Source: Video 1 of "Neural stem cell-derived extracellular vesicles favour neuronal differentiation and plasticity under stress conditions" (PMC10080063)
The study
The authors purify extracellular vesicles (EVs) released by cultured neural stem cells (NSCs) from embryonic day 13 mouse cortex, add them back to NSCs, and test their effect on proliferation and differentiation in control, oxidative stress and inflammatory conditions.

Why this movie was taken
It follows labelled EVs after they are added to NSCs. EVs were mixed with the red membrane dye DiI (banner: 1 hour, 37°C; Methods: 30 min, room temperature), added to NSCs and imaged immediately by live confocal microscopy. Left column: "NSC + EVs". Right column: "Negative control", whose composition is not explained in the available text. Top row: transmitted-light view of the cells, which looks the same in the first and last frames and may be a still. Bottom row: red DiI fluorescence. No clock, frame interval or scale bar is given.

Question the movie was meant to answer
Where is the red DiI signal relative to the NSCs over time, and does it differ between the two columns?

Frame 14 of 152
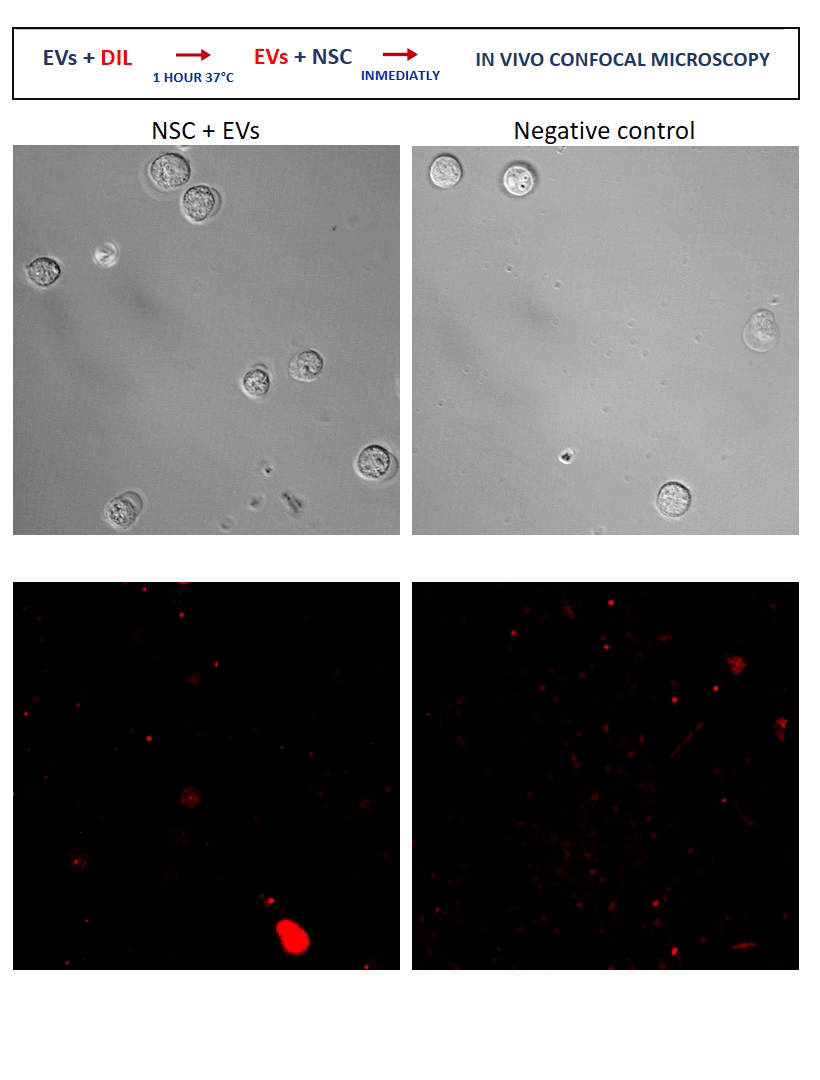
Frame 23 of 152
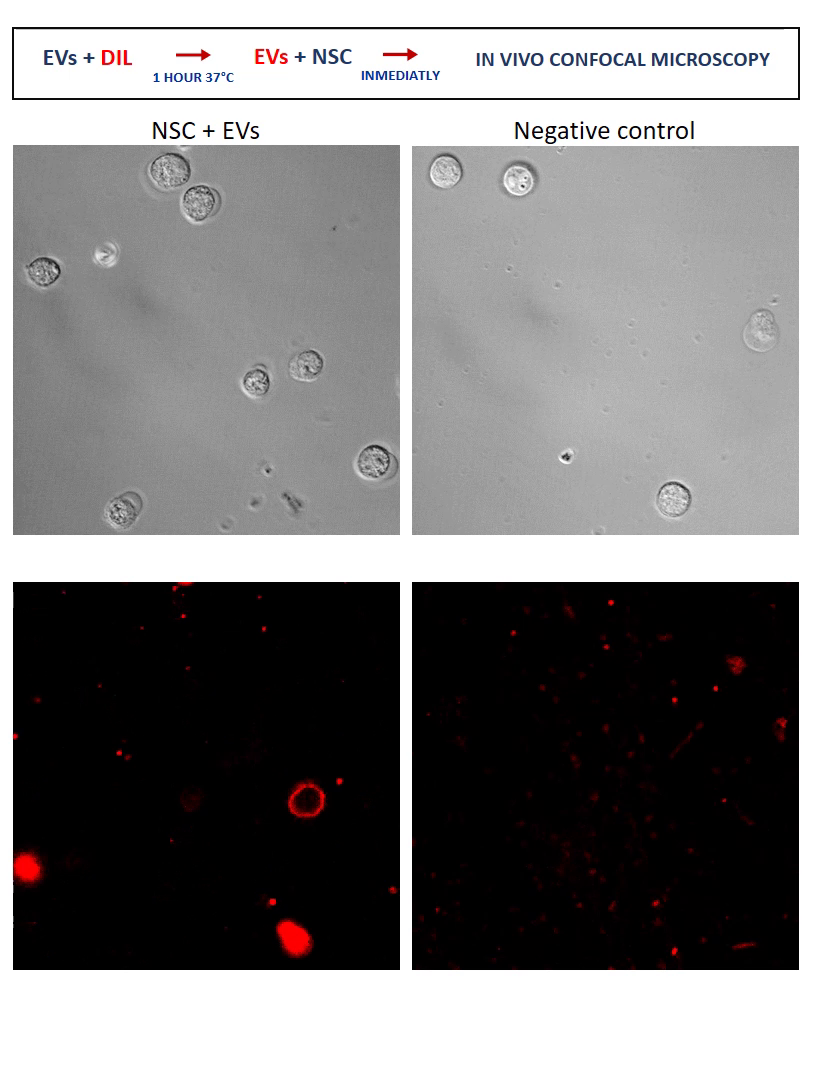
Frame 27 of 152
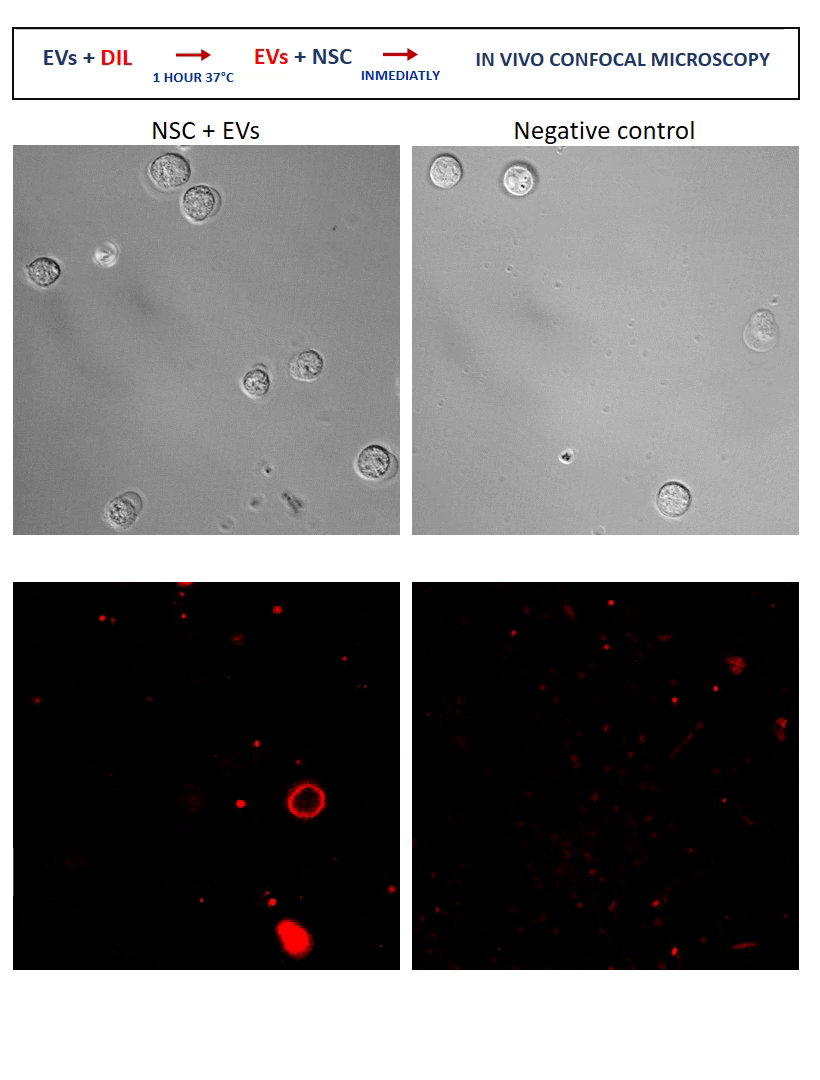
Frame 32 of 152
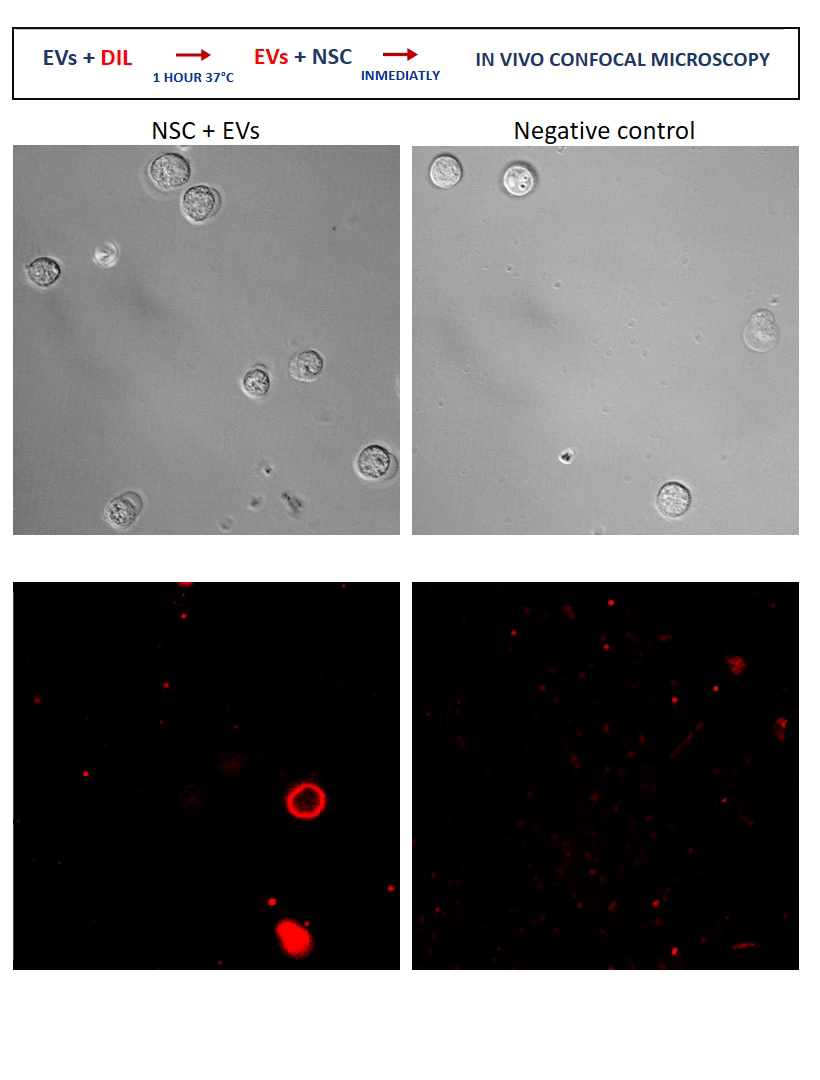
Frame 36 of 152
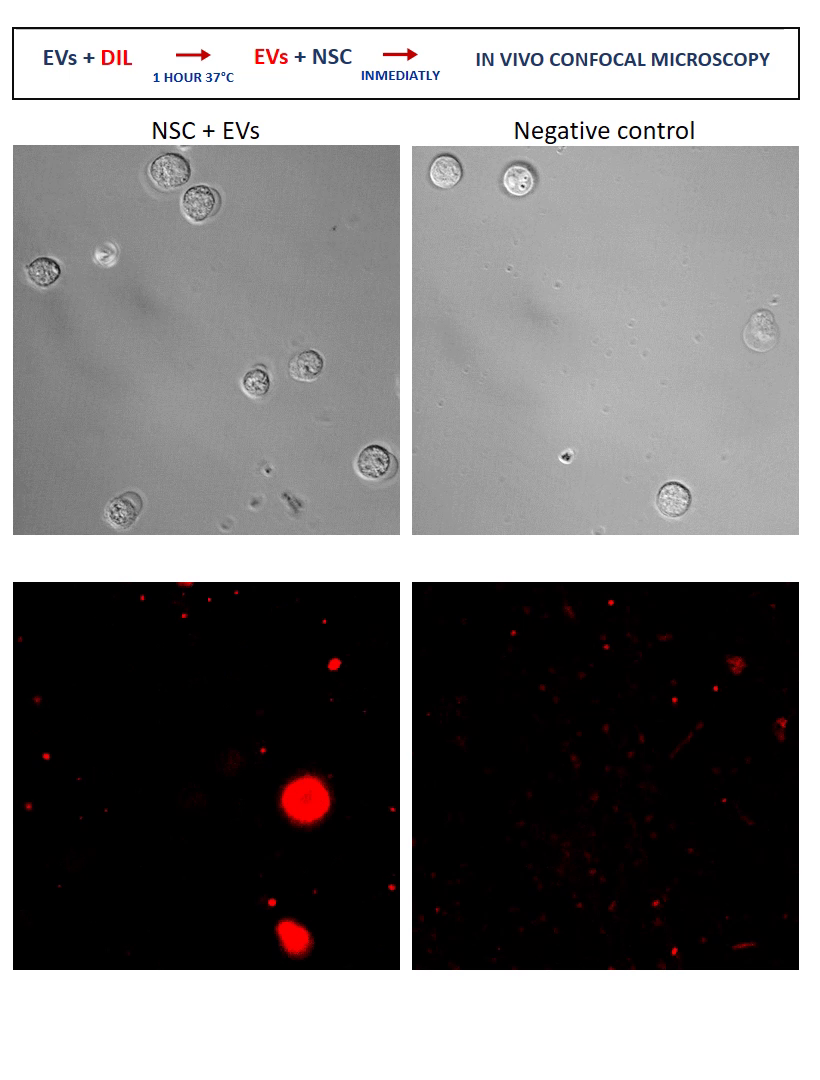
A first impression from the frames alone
One NSC acquires a continuous DiI rim after a visible particle contact at its edge. Seen: a particle lies on this cell's edge at frame 10 and only a trace is left at frame 14. At frame 19 a faint uneven rim appears with a bright spot at the same site and another at the top. The rim is nearly continuous by frame 23 and stronger by frame 32, around a mostly dark interior. Known: DiI diffuses laterally once inserted in a continuous membrane. Inference: one or a few contacts may have passed lipid dye to the cell surface, by fusion, hemifusion or simple dye transfer, before any endosome-like spots are seen. This whole-surface route differs from the punctate endocytic pattern usually expected of EV uptake, and the background does not explain it.

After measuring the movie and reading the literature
One cell's red rim precedes sudden whole-cell staining
One of seven stem cells given dye-labelled vesicles gained a red outline and then filled with red in a single step, but the particle first seen touching it was too faint to supply that signal, similar contacts on other cells gave no outline, and the movie cannot say whether vesicles, loose dye or a failing cell was responsible.

Several tests this claim needs cannot be run: viability, depth, an EV-specific tag, a time scale and a repeat. The cause is therefore untested.

What is seen is clear. In the EV column, 1 of 7 stem cells gains a red rim; 0 of 4 do in the dye-only control. A small particle lies on that cell's edge at frame 10 and a dim remnant at frame 14. A faint uneven ring with two bright spots follows at frame 19, and a complete ring from 23. The movie has only about ten distinct images of this column, at an unknown interval, and plays the two columns one after the other.

Part of the first reading stands: dye reaches the outline before the interior, so simple transfer to the surface membrane is plausible. The link to that one particle is weak. The cell's section carries 43-72 times the particle's signal at frame 23, over a range of display assumptions, although only 4.5-10 times at frame 19. The ring does not fade away from the contact. Spots of equal or greater signal rest on other cells without a rim: 3 of the 6 other EV-column cells and 2 of 4 control cells had persistent spots. Between frames 32 and 36 the centre jumps from 35 to 232 and the cell saturates, while nearby debris shows no gain step.

I favour bulk staining of one receptive cell by lipophilic dye from several sources, at about 45%. Methods describe no dye removal, and DiI aggregates in physiological salt. Loss of membrane integrity would explain the final filling, but it is a guess without a viability marker, and the cell looks much like its neighbours in the earlier bright-field.

Evidence against me must be stated. The dye-only control has more particles, 34-94 against 18-51 per image, yet no rim, and one control cell's spot fades almost completely with no rim. This keeps an EV-dependent route alive at about 20%. Yet a single event among 11 cells would fall in the EV column 64% of the time by chance.

The paper calls rising red "uptake" and reports an absence of fluorescence in the control; the control panel does contain red particles. None of its six figures shows this experiment. The nearest paper, PMC5699187, already warns that lipophilic dye transfer need not mean vesicle uptake. What remains new is one cell's rim-then-fill sequence, better read as a caution about this video than as evidence of fusion.

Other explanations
1. Many EVs staining the surface by fusion or EV-dependent lipid exchange: about 20%. For: the only rim (1 of 7) is in the EV column, despite more particles in the control (0 of 4); two spot regions attached at frame 19. Against: 64% chance of that split by luck; 3 of 6 other EV cells kept spots with no rim; no EV tag.
2. Fusion or hemifusion of the one frame-10 particle (reader's central reading): about 7%. For: same site at 10 and 14, bright sector there at 19, spot loses about 84% (1836 to 295). Against: 43-72-fold shortfall at 23; no gradient; no rim at 14, though that dye spread thin would be below display black; a control spot faded similarly without a rim.
3. A dye-laden body settling on the cell, at least for the 32-36 step: about 13%. For: non-cell signal rises 1.1e5 to 2.5e5 and returns as a saturated body passes at frame 23; the step is abrupt. Against: the rim follows this cell's outline over four images first.
4. Focus or gain alone: about 5%. Against: steady debris brightness and edge sharpness; a local z shift of this cell is not excluded.
5. Undetermined: about 10%.

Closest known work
NEAREST, opened: PMC5699187. Lipophilic dye reaches recipient cells substantially through non-vesicular contaminants, so uptake claims need controls. Same: dye signal is not proof of EV uptake. Different: dye was filtered out, and the readout was cell images after 3 h, not one live cell. Its PBS dye-only control was negligible after washing, so it supports contaminants more than free dye. What is left as new here is only the rim-then-fill sequence in one cell.
Also opened: PMC10100391, DiI aggregates at about 150 mM NaCl, aggregates EV-sized; no rim in the passages read. PMC5000693 (review), EV binding and fusion with the plasma membrane, so the reader's mechanism is already proposed. PMC12949999, tagged live EV-fusion assay; VSV-G fusion spots later followed by plasma-membrane fluorescence. PMC6128481, DiD-exosome dye transfer without detectable K-Ras transfer. PMC10353338, DiI transfer between cells and retention in dead cells inferred as confounders. PMC7768372, dyes can diffuse to other membranes.
Abstract opening only: PMC13171887, lack of evidence for CD63-EV cargo release.

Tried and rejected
Gradient from the contact: none beyond the attached spots. Rims on other cells: 0 of 10, with the same measure detecting the positive cell at frame 19 (23 of 24 sectors). An earlier automatic cell mask included debris and caption pixels; a check uses hand-placed circles instead and replaces it. My first 60-100-fold shortfall was narrowed to a sensitivity range of 43-72 (frame 23) and 71-173 (frame 32), only 4.5-10 at frame 19. Gain step: none. Lateral-diffusion rate: not testable without a clock. Searches for death-linked lipophilic-dye filling found no direct match, so that part has no literature support here.

